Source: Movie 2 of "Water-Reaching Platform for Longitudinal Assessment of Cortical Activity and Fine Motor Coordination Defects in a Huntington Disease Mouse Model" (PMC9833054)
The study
The authors train water-restricted, head-fixed female mice daily for about two months to reach for a water drop, while filming behaviour and imaging the cortex. They compare heterozygous zQ175 (HD) mice with wild-type littermates, starting at about 5.5 months.

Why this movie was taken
It is the representative HD example of a rewarded trial; Movie 1 is the wild-type counterpart. Top: dorsal cortex imaged through the skull, Thy1-GCaMP6s calcium signal shown as ΔF/F in false colour (no colour key; warmer presumably means higher). Middle and bottom: infrared front and side views of the same mouse. Scale bar 0.5 mm (cortex panel). In the task, a 0.1 s light cue comes 2 s after recording starts, and a buzzer with a water drop at 6 s. Behaviour was recorded at 60 Hz; training day, playback speed and the movie's position within the trial are not stated.

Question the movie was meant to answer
What do the forelimbs do during a rewarded trial, and where and when does cortical calcium signal change relative to these movements?

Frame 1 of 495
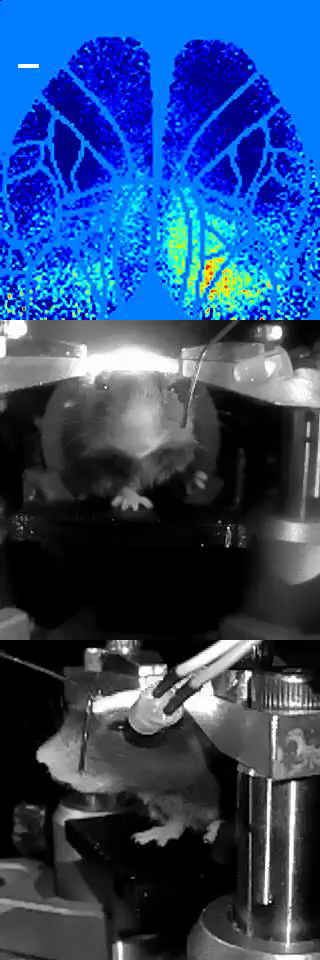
The system is a motor circuit in an awake, head-fixed mouse, presented as the heterozygous zQ175 Huntington example. Pyramidal neurons in motor cortex drive the forelimb through the spinal cord and also excite the striatum, which helps select and scale movements. Mutant huntingtin is known to disturb striatal neurons and their cortical input. Thy1-GCaMP6s reports calcium entry mainly in excitatory neurons, so each cortical pixel pools population activity, smoothed by the slow indicator. The trial asks how this cortex behaves when cue, water and reaching follow one another; one animal cannot establish a genotype effect.

At this moment the mouse is not reaching. One forepaw rests with digits spread on the support near the midline, the other is held further to the side, and the mouth is unoccupied by either paw. Frontal and forelimb sensorimotor cortex are correspondingly low relative to baseline. Activity is instead raised in posterior medial cortex, probably retrosplenial and neighbouring visual areas, and far more in one hemisphere. Spontaneous activity or arousal could produce this, although such strong asymmetry, and the noisy posterior margins, leave room for uneven illumination or blood-volume effects. A visual response is possible, but no cue is identifiable here.

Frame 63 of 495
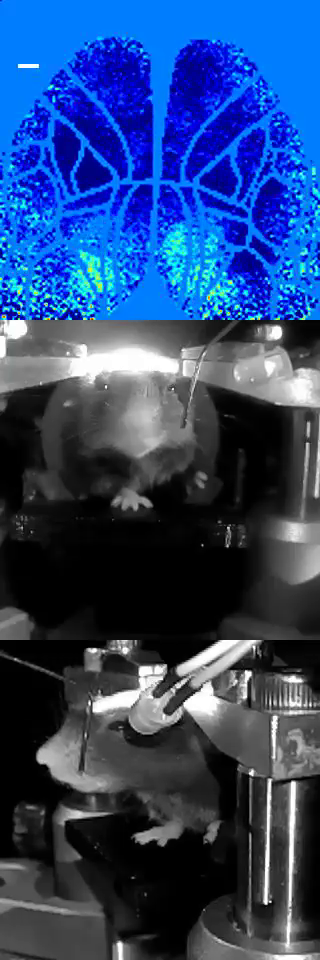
Posterior cortex goes from a strongly one-sided state to a weaker, more balanced one while the mouse keeps still. The intense retrosplenial and visual signal in one hemisphere persists at first, then fades and retreats toward the midline. A smaller patch emerges at the matching site in the other hemisphere. By the end, posterolateral cortex on the formerly dominant side has dropped low.

The wild-type example (Movie 1) also starts with raised retrosplenial and visual signal that runs down, within about the first 45 frames, and is more symmetrical. A trial-start effect common to both mice is therefore at least as likely as a chance fluctuation: the imaging light coming on could drive visual areas, or the baseline calculation could exaggerate the start. Homotopic areas linked through the corpus callosum often co-fluctuate, and slow GCaMP6s decay would prolong the fade. The changing balance weakens the earlier idea of fixed uneven illumination, though blood-volume changes remain possible.

Both forepaws hold their resting positions, and motor and forelimb sensory cortex stay low, with no sustained preparatory rise visible. The posterior changes therefore occur without overt reaching; whether small whisker or postural movements contribute cannot be resolved.

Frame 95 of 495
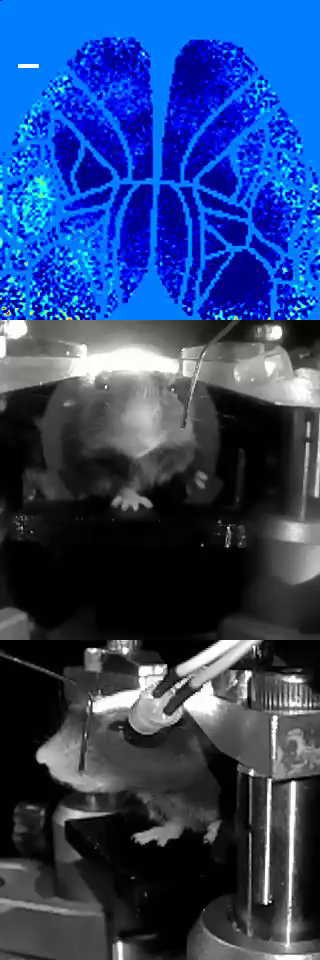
Activity is changing location rather than simply dying out. The midline retrosplenial signal, present in both hemispheres at the start, collapses early. Lateral cortex of one hemisphere then rises, inside the whisker barrel field of the overlaid atlas, alongside lingering posterior activity. This lateral patch outlasts the retrosplenial signal and is weaker but still present at the end. Late in the interval, retrosplenial cortex briefly and faintly brightens again, and the other hemisphere shows a weaker lateral rise nearer face cortex.

The shift fits sensory and midline networks fluctuating partly independently in a waiting animal. If water delivery marks 6 s, the movie runs at about 40 frames per second of trial time and the light cue falls near frame 81. The barrel-field rise starts earlier than that, so the cue did not begin it. The faint retrosplenial return follows within about a quarter of a second and could be a cue response, but no light flash is detectable and the change is little larger than the brain-wide fluctuations around it.

Frontal motor cortex on the side of the stronger lateral patch shows only a faint, transient rise, while the limb sensory areas stay mostly low. Both paws hold their resting positions, so this activity is not tied to a reach.

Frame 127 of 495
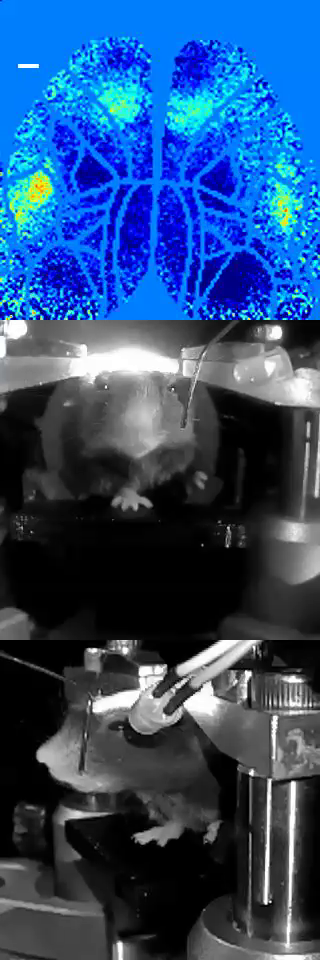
The cortex shifts from scattered posterior activity to coordinated activation of frontal motor and lateral sensory areas in both hemispheres. The residual posterolateral signal fades first. Medial frontal cortex, probably secondary motor, then rises in the hemisphere that already held the stronger lateral patch. The opposite frontal area follows and nearly matches it by the end. Both lateral patches, which fall largely in the whisker barrel field of the overlaid atlas, strengthen over the same late phase.

Frontal motor and somatosensory areas excite each other reciprocally, and callosal axons couple the hemispheres, so this pattern fits a shared sensorimotor network being recruited. Upper-limb sensory cortex takes a smaller share, rising from very low toward the baseline level, while lower-limb cortex stays low. Both paws keep their resting posture, so reaching has not begun. Whisking or orofacial movement could drive this, but the snout moves no more than at rest, so it would have to be slight; rising arousal or preparation is also likely. A delayed cue response is possible, since most of the build-up follows the expected cue time, but it is gradual and begins in one hemisphere.

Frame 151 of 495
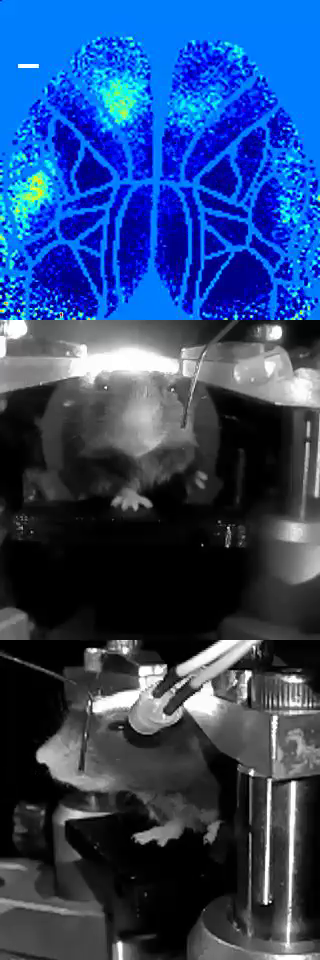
The frontal-lateral network reaches its peak about a third of the way through the interval and then starts to shut down, all without a reach. The barrel-field patch in the dominant hemisphere intensifies first and stays high through much of the interval. Medial frontal cortex stays active on both sides alongside it, then the weaker hemisphere's frontal and lateral signals fall most by the end, leaving a one-sided residue. Retrosplenial cortex sinks further below its earlier level while the frontal areas are active.

The joint rise and late decline suggest shared drive, probably through reciprocal sensory-motor and callosal connections. Unequal local input or excitability could explain why one side outlasts the other, and slow indicator decay would prolong any residue. Upper-limb sensory cortex and adjacent primary motor cortex join weakly at the peak, reaching about baseline, and fall back before the frontal signal does. Both paws keep their resting posture, so even this modest limb-area recruitment launched no visible forelimb movement. The decline argues against preparation that builds steadily toward a reach; a transient orofacial, arousal or delayed cue response remains possible, the peak coming about 1.4 s after the expected cue.

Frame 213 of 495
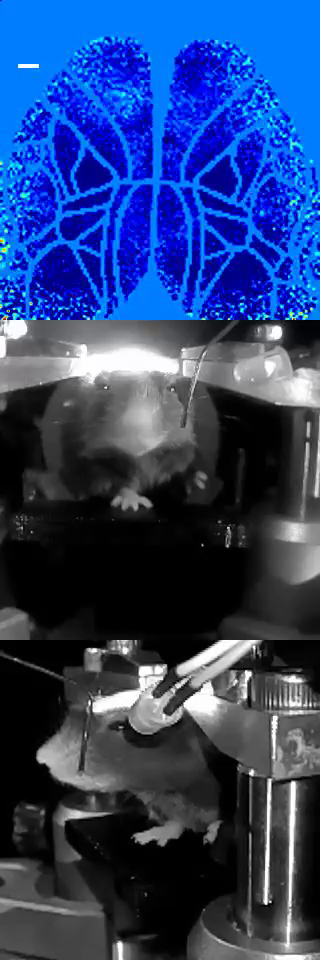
The frontal-lateral network runs down to a quiet cortex before any reach. Barrel-field cortex in the dominant hemisphere drops quickly, while medial frontal cortex on the same side fades slowly and almost without interruption. Short brightenings on the way down involve the whole dorsal surface and last only a few frames, so they look like global fluctuations, perhaps pulse or blood-related, rather than a second activation of this network.

As frontal activity wanes, anterior retrosplenial cortex brightens for a few tenths of a second, more strongly in the dominant hemisphere, and then subsides; by the end nearly all areas are low. This retrosplenial event stands clear of the global fluctuations and involves medial frontal cortex only slightly, so midline cortex can activate separately from the sensorimotor network, as spontaneous or arousal-related activity might. A single occurrence cannot show regular alternation between the two. The final low may combine reduced firing with increased blood volume absorbing fluorescence.

Both paws hold their resting posture and limb sensory cortex stays low, so no sustained preparatory activity is visible.

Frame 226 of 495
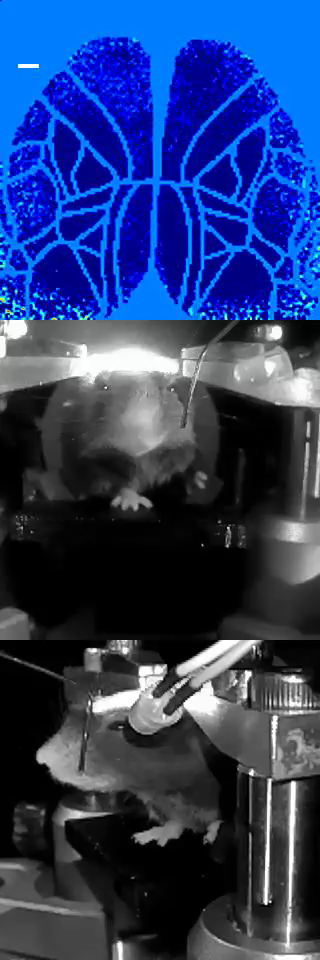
The cortex settles further into the quiet state, with signal now low across almost the whole dorsal surface. Medial frontal cortex of the dominant hemisphere keeps only a faint residue, while its counterpart, retrosplenial cortex and the limb sensory areas fall to uniformly low levels. Reduced excitatory firing, continued GCaMP6s decay and blood absorbing more fluorescence could all contribute, and the breadth of the low makes a shared cause such as arousal or blood volume more likely than silencing of one motor area. Active waiting could also suppress cortex, but the trial phase is unknown.

A faint brightening on the way down involves frontal and retrosplenial cortex together and vanishes almost at once, so it may be only a global signal fluctuation. It gives no support to the alternation between these networks suggested earlier.

Both paws hold their resting posture, so the quieting accompanies continued immobility, with no sign of a reach being launched or of a water response.

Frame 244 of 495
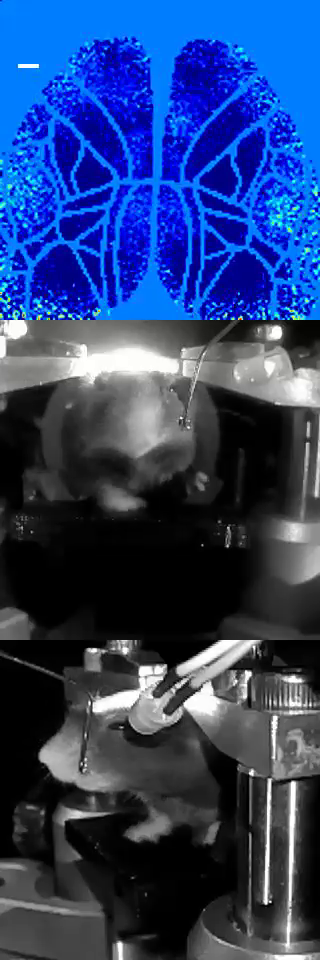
The trial moves from waiting to response: a water drop now hangs from the spout, and the resting forepaw near the midline has begun to move, its spread digits drawn in and blurred while the paw is still low. The order is tight. The drop emerges first, the snout and face move within a frame or two, and the paw moves about 50–75 ms after the drop appears. Sound-triggered whisking in other mice starts at 67–100 ms (PMC13326863), so a quick reaction to the simultaneous buzzer is likely, with anticipation of a regular delivery time as an alternative. The wild-type example stays almost still for about 0.3–0.4 s after its drop. Whether this movement becomes a reach is not yet visible.

Cortex starts to reactivate before the drop. Barrel-field cortex climbs on both sides, now slightly more strongly in the formerly weaker hemisphere. Retrosplenial cortex rises faintly on both sides, and a small medial frontal focus, probably secondary motor, emerges beside the stronger lateral patch. This early rise could reflect anticipation, unresolved whisking or a spontaneous fluctuation.

Limb sensory cortex remains at the bottom of the display range; slow GCaMP6s signals may lag the paw's first movement.

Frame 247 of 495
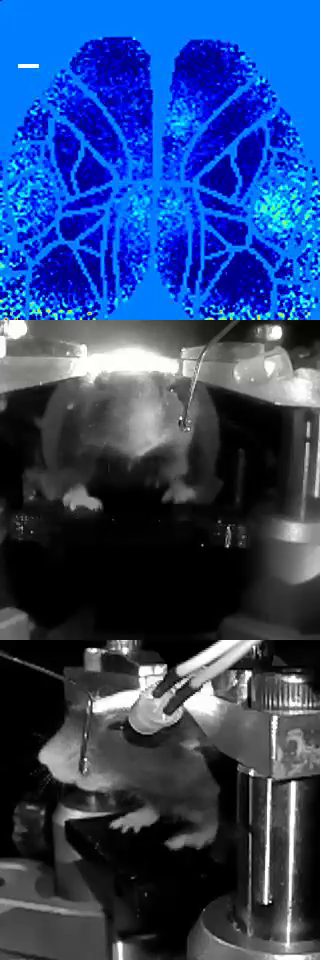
The mouse first answers the drop with a two-handed change of stance rather than a reach. The forepaw that rested near the midline sweeps outward and replants with its digits spread, while the opposite paw, on the spout side, lowers and opens. Both end low and apart, and the drop still hangs untouched. The first movement noted earlier was thus the start of bilateral repositioning, probably an anticipatory postural adjustment that frees or braces the limbs, or a startle-like reaction to the buzzer; spinal and brainstem circuits can coordinate either.

Lateral sensory cortex in the newly stronger hemisphere keeps intensifying, and medial frontal and anterior retrosplenial cortex rise clearly only at the end, after both paws have moved. This order fits arousal, buzzer input or sensory feedback joining the earlier build-up, but a brief cortex-wide dip just beforehand exaggerates the late rise and slow GCaMP6s blurs timing. Primary limb sensory cortex remains low despite the paw movement.

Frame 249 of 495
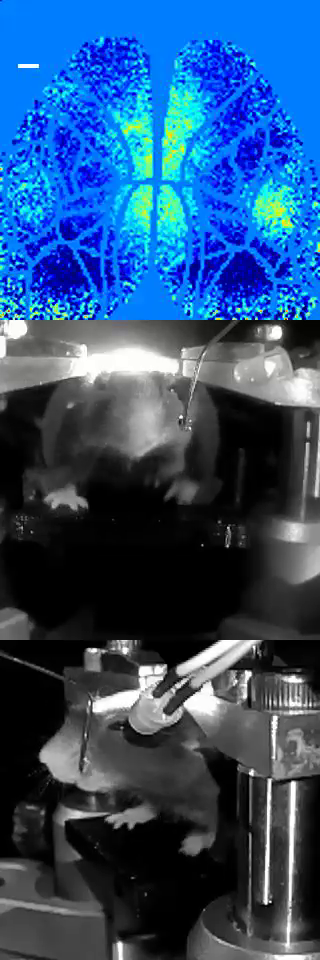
The midline cortex ignites in both hemispheres just as the paws take different roles. Medial frontal cortex, probably secondary motor with neighbouring cingulate, and retrosplenial cortex climb together, first modestly and then steeply. The stronger lateral sensory patch intensifies too, and the frontal asymmetry shrinks. Such near-synchrony suggests shared drive, through thalamic or arousal input and callosal links, rather than activity spreading slowly across cortex. A slight brightening elsewhere suggests some global contribution, but the midline rise is far larger.

The paw away from the spout stays planted with its digits spread, probably as a brace. The spout-side paw has not settled: it blurs, draws back toward the body and gathers its digits, perhaps unloading before a reach, though it remains low and the drop is untouched. Because movement preceded this surge, the surge may reflect cue, arousal or feedback as well as reach planning. Limb sensory cortex still lags well behind.

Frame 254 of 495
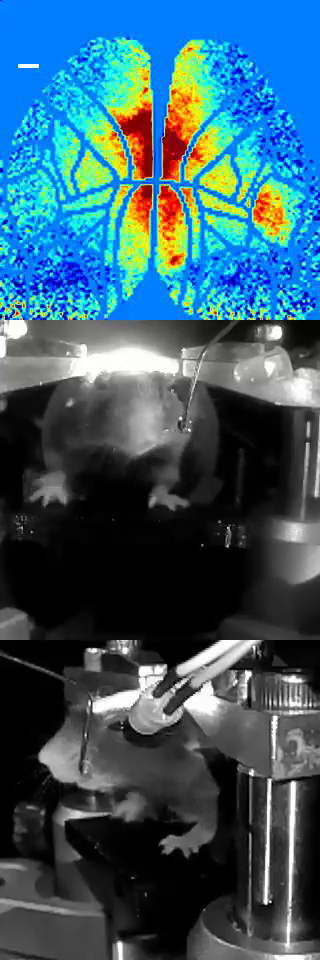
The mouse is still shuffling its stance while a strong sensorimotor activation builds in cortex. The spout-side paw quickly replants with spread digits, so its earlier withdrawal was another step rather than unloading for a reach. The opposite paw then moves, blurring and lifting slightly, so it is no longer a fixed brace. Neither paw rises toward the drop.

Medial frontal cortex, probably secondary motor and cingulate, and anterior retrosplenial cortex climb in parallel and pass half of their eventual rise within a frame of each other; medial frontal cortex then becomes the stronger. Limb sensory cortex and adjacent primary motor cortex climb on both sides a few frames, about 0.1 s, behind. Touch and proprioceptive feedback from the stepping paws, relayed through thalamus, could drive this delayed rise; frontal projections and slow GCaMP6s kinetics could also contribute. Limb areas start from below the display floor, so part of the apparent delay may come from the display.

Posterolateral visual cortex stays comparatively low, arguing against a purely global signal. The sharpest frontal foci lie along midline vessels, where brain motion or blood changes could add to them.

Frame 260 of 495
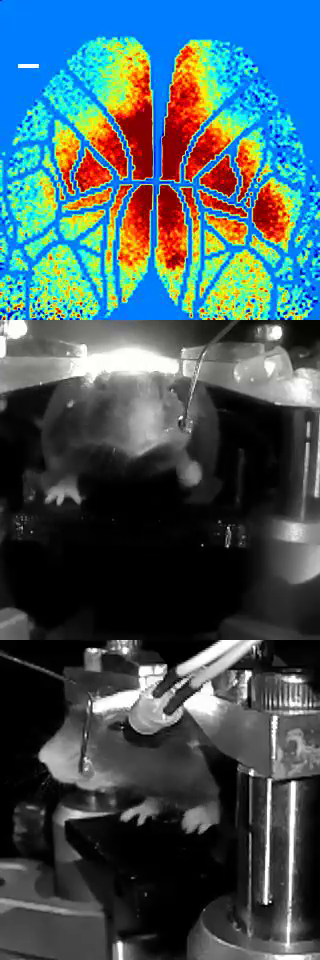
The mouse finally unloads a limb: the spout-side paw leaves the support and rises with its digits gathered, probably the start of a reach, though the drop is still untouched. The opposite paw finishes its step first and stays planted, so body weight can shift onto it before lift-off.

Limb sensory and adjacent primary motor cortex climb in both hemispheres while the spout-side paw is still down, pause briefly, then climb further as it lifts. The early part could combine feedback from the opposite paw's step with preparation; motor output and feedback from the lifting limb probably add to the later rise. The near-symmetrical activation extends into lower-limb and trunk areas of the overlaid atlas, so it fits whole-body postural engagement better than a command confined to one hemisphere.

Visual cortex is later and lower, but it rises almost as much over this interval, which weakens the earlier argument against a global contribution. Arousal or movement-related fluorescence changes may therefore add to the sensorimotor response.

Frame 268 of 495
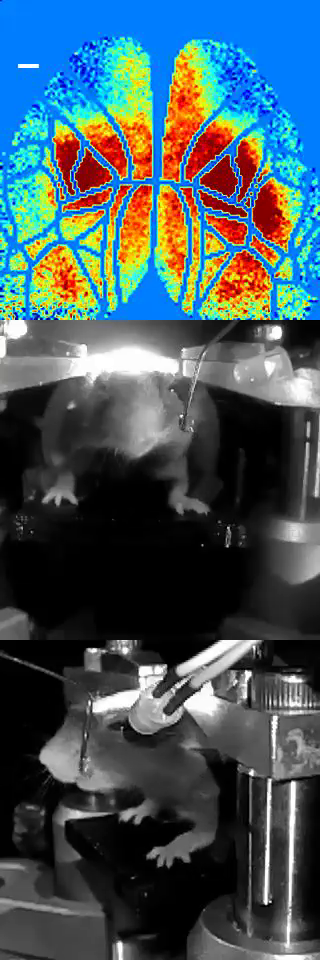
The lifted limb turns out to be another step, not a reach: the spout-side paw hangs briefly with its digits gathered, then drops quickly and replants with them spread, while the opposite paw bears weight and the water stays untouched. This corrects the earlier reading of lift-off as a probable reach onset.

The balance shifts from midline to sensorimotor cortex. Medial frontal and retrosplenial signals hold while the paw is raised, fall steeply as it descends and lands, and begin to recover by the end. The fall is deepest over vessel-shaped patches beside the midline and much shallower in retrosplenial cortex away from it, and it is abrupt for GCaMP6s. Brain motion or blood change in midline vessels as the limb lands is therefore a likely part of it, and it is weak evidence for fading initiation drive. Limb sensory cortex instead strengthens in both hemispheres and stays high, probably carrying touch and proprioceptive feedback alongside motor-cortical input, although much of it sits at the display ceiling.

Visual cortex rises on both sides, as movement and arousal can cause in other mice. Anterolateral frontal cortex dips meanwhile, so this is not a uniform global increase.

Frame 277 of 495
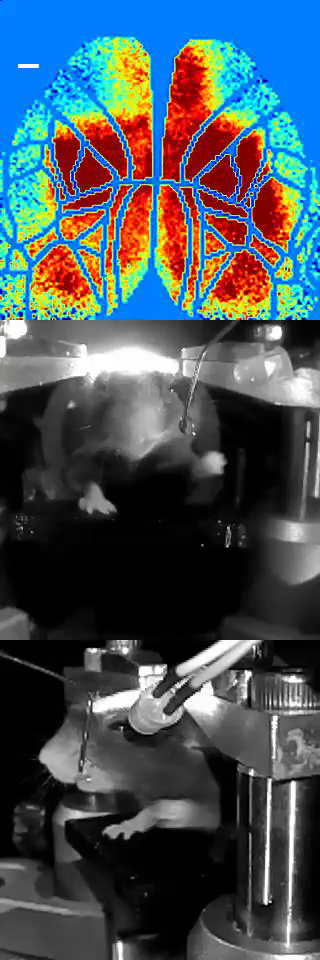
The mouse builds a new support posture, then lifts the spout-side paw again. The opposite paw sweeps inward and replants near the midline with its digits spread, probably bringing support under the body. Only then does the spout-side paw leave the support, blur, and swing up and outward with gathered digits. It rises fast and this order suits a reach, but the last lift ended as a step and contact with the drop is not visible.

Medial frontal cortex re-intensifies from before the opposite paw moves, mainly in one hemisphere, so its earlier fall was a transient dip rather than lasting loss of initiation drive. If the cortex is shown unmirrored, this hemisphere is contralateral to the lifting paw, fitting preparation; movement of the other paw and arousal also fit.

Limb sensory and motor cortex stay high on both sides, and activation broadens anteriorly. Retrosplenial and visual rises suggest arousal or global fluorescence also contributes.

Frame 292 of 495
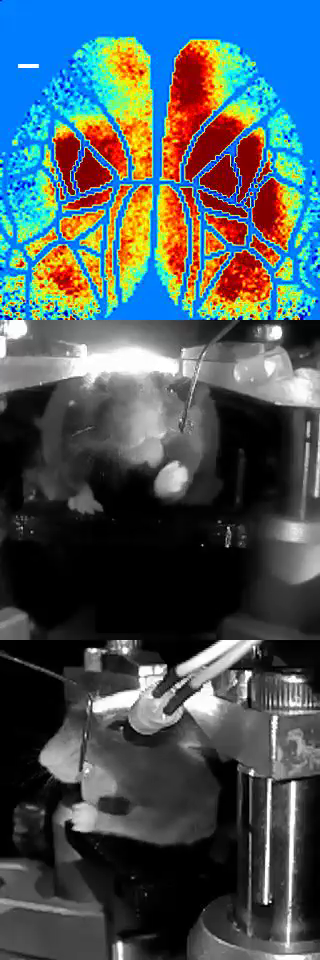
The lift becomes true reaching: the spout-side paw stays airborne while the opposite paw bears weight. The reaching paw opens as it drops slightly, then sweeps inward below the spout with its digits gathered, and swings out again. A second stroke carries it up, blurred and open, close beneath the drop, then back toward the chin as a closed fist. A rounded pale structure, probably tongue or lowered jaw, emerges below the snout as the paw retracts, suggesting hand-to-mouth coordination. Contact is unresolved, and water is still on the spout, so the second stroke missed or took only part of it. Repeated correction need not reflect HD.

Cortical activity becomes lateralised in front: anterior medial frontal cortex keeps rising in one hemisphere but stays level in the other. If the cortex is unmirrored, the rising side is contralateral to the reaching paw, fitting crossed motor control and feedback. Posterior medial frontal and retrosplenial signals instead fall in both hemispheres after a brief peak, and visual cortex eases mainly on the other side. Limb areas remain high bilaterally, probably partly through bracing and slow indicator decay, although many of their pixels are at the display ceiling.

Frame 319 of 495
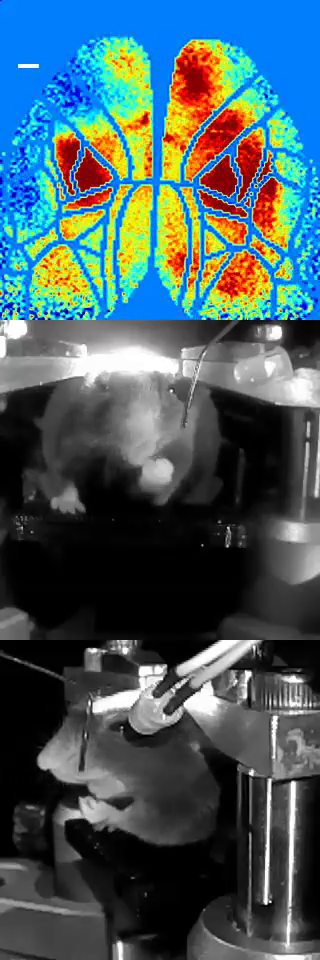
The mouse repeats its reach and finally collects water. The spout-side paw makes three more strokes, roughly 8 frames or 0.2 s apart. The first two sweep up below the drop and close into a fist near the mouth while water still hangs there, supporting the idea that earlier strokes failed or took only part. The third carries the paw open up to the drop, the water smears across the digits, and the paw returns as a fist with a glint on it, leaving the spout bare. Between strokes a rounded pale structure, probably the tongue, comes out as the paw retracts and is gone during upstrokes, so paw and mouth take turns. After the last stroke it extends down to the fist, probably for licking. The opposite paw braces throughout.

Anterior frontal cortex rises in both hemispheres toward the contact stroke, stays strongest in the presumed contralateral one, then falls once the paw retracts, as would fit reduced drive to reach after success. Retrosplenial and posterior medial frontal cortex instead run down through the strokes and rebound only briefly afterward; the rebound includes vessel-shaped midline patches, so motion may produce it. Limb sensory cortex eases but stays high bilaterally, probably through grasp and bracing feedback plus slow GCaMP6s decay.

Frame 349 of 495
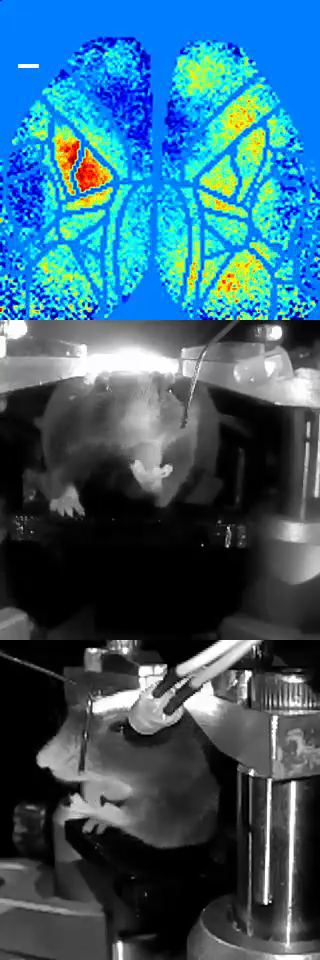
The mouse switches from reaching to consuming. The spout-side paw stays raised beneath the mouth, and a pale oral structure, probably tongue with lower jaw, comes down onto it again and again, about 5–6 times per second. Mice lick at about 5 Hz in other work (PMC11870073), so this is rhythmic licking of water off the hand. The fist loosens and the digits spread, but the paw does not return to the bare spout. The opposite paw remains planted.

Without further reaching strokes, cortical drive runs down. Medial frontal and retrosplenial cortex fall first, while frontal and lateral primary motor cortex in the presumed contralateral hemisphere fade more gradually. The medial frontal signal also flickers in step with the licks. Limb sensory cortex in the contralateral hemisphere declines, reversing the asymmetry: the other hemisphere's limb areas outlast it, most clearly in the lower-limb part of the atlas. If unmirrored, that side serves the bracing body half, so load on forelimb, trunk and hindlimb could maintain it while the airborne paw relaxes its grip. Slow GCaMP6s decay alone would not readily explain unequal loss, although display saturation hides the starting level. Licking continues as mean frontal activity falls, so brainstem rhythm generators may largely carry it.

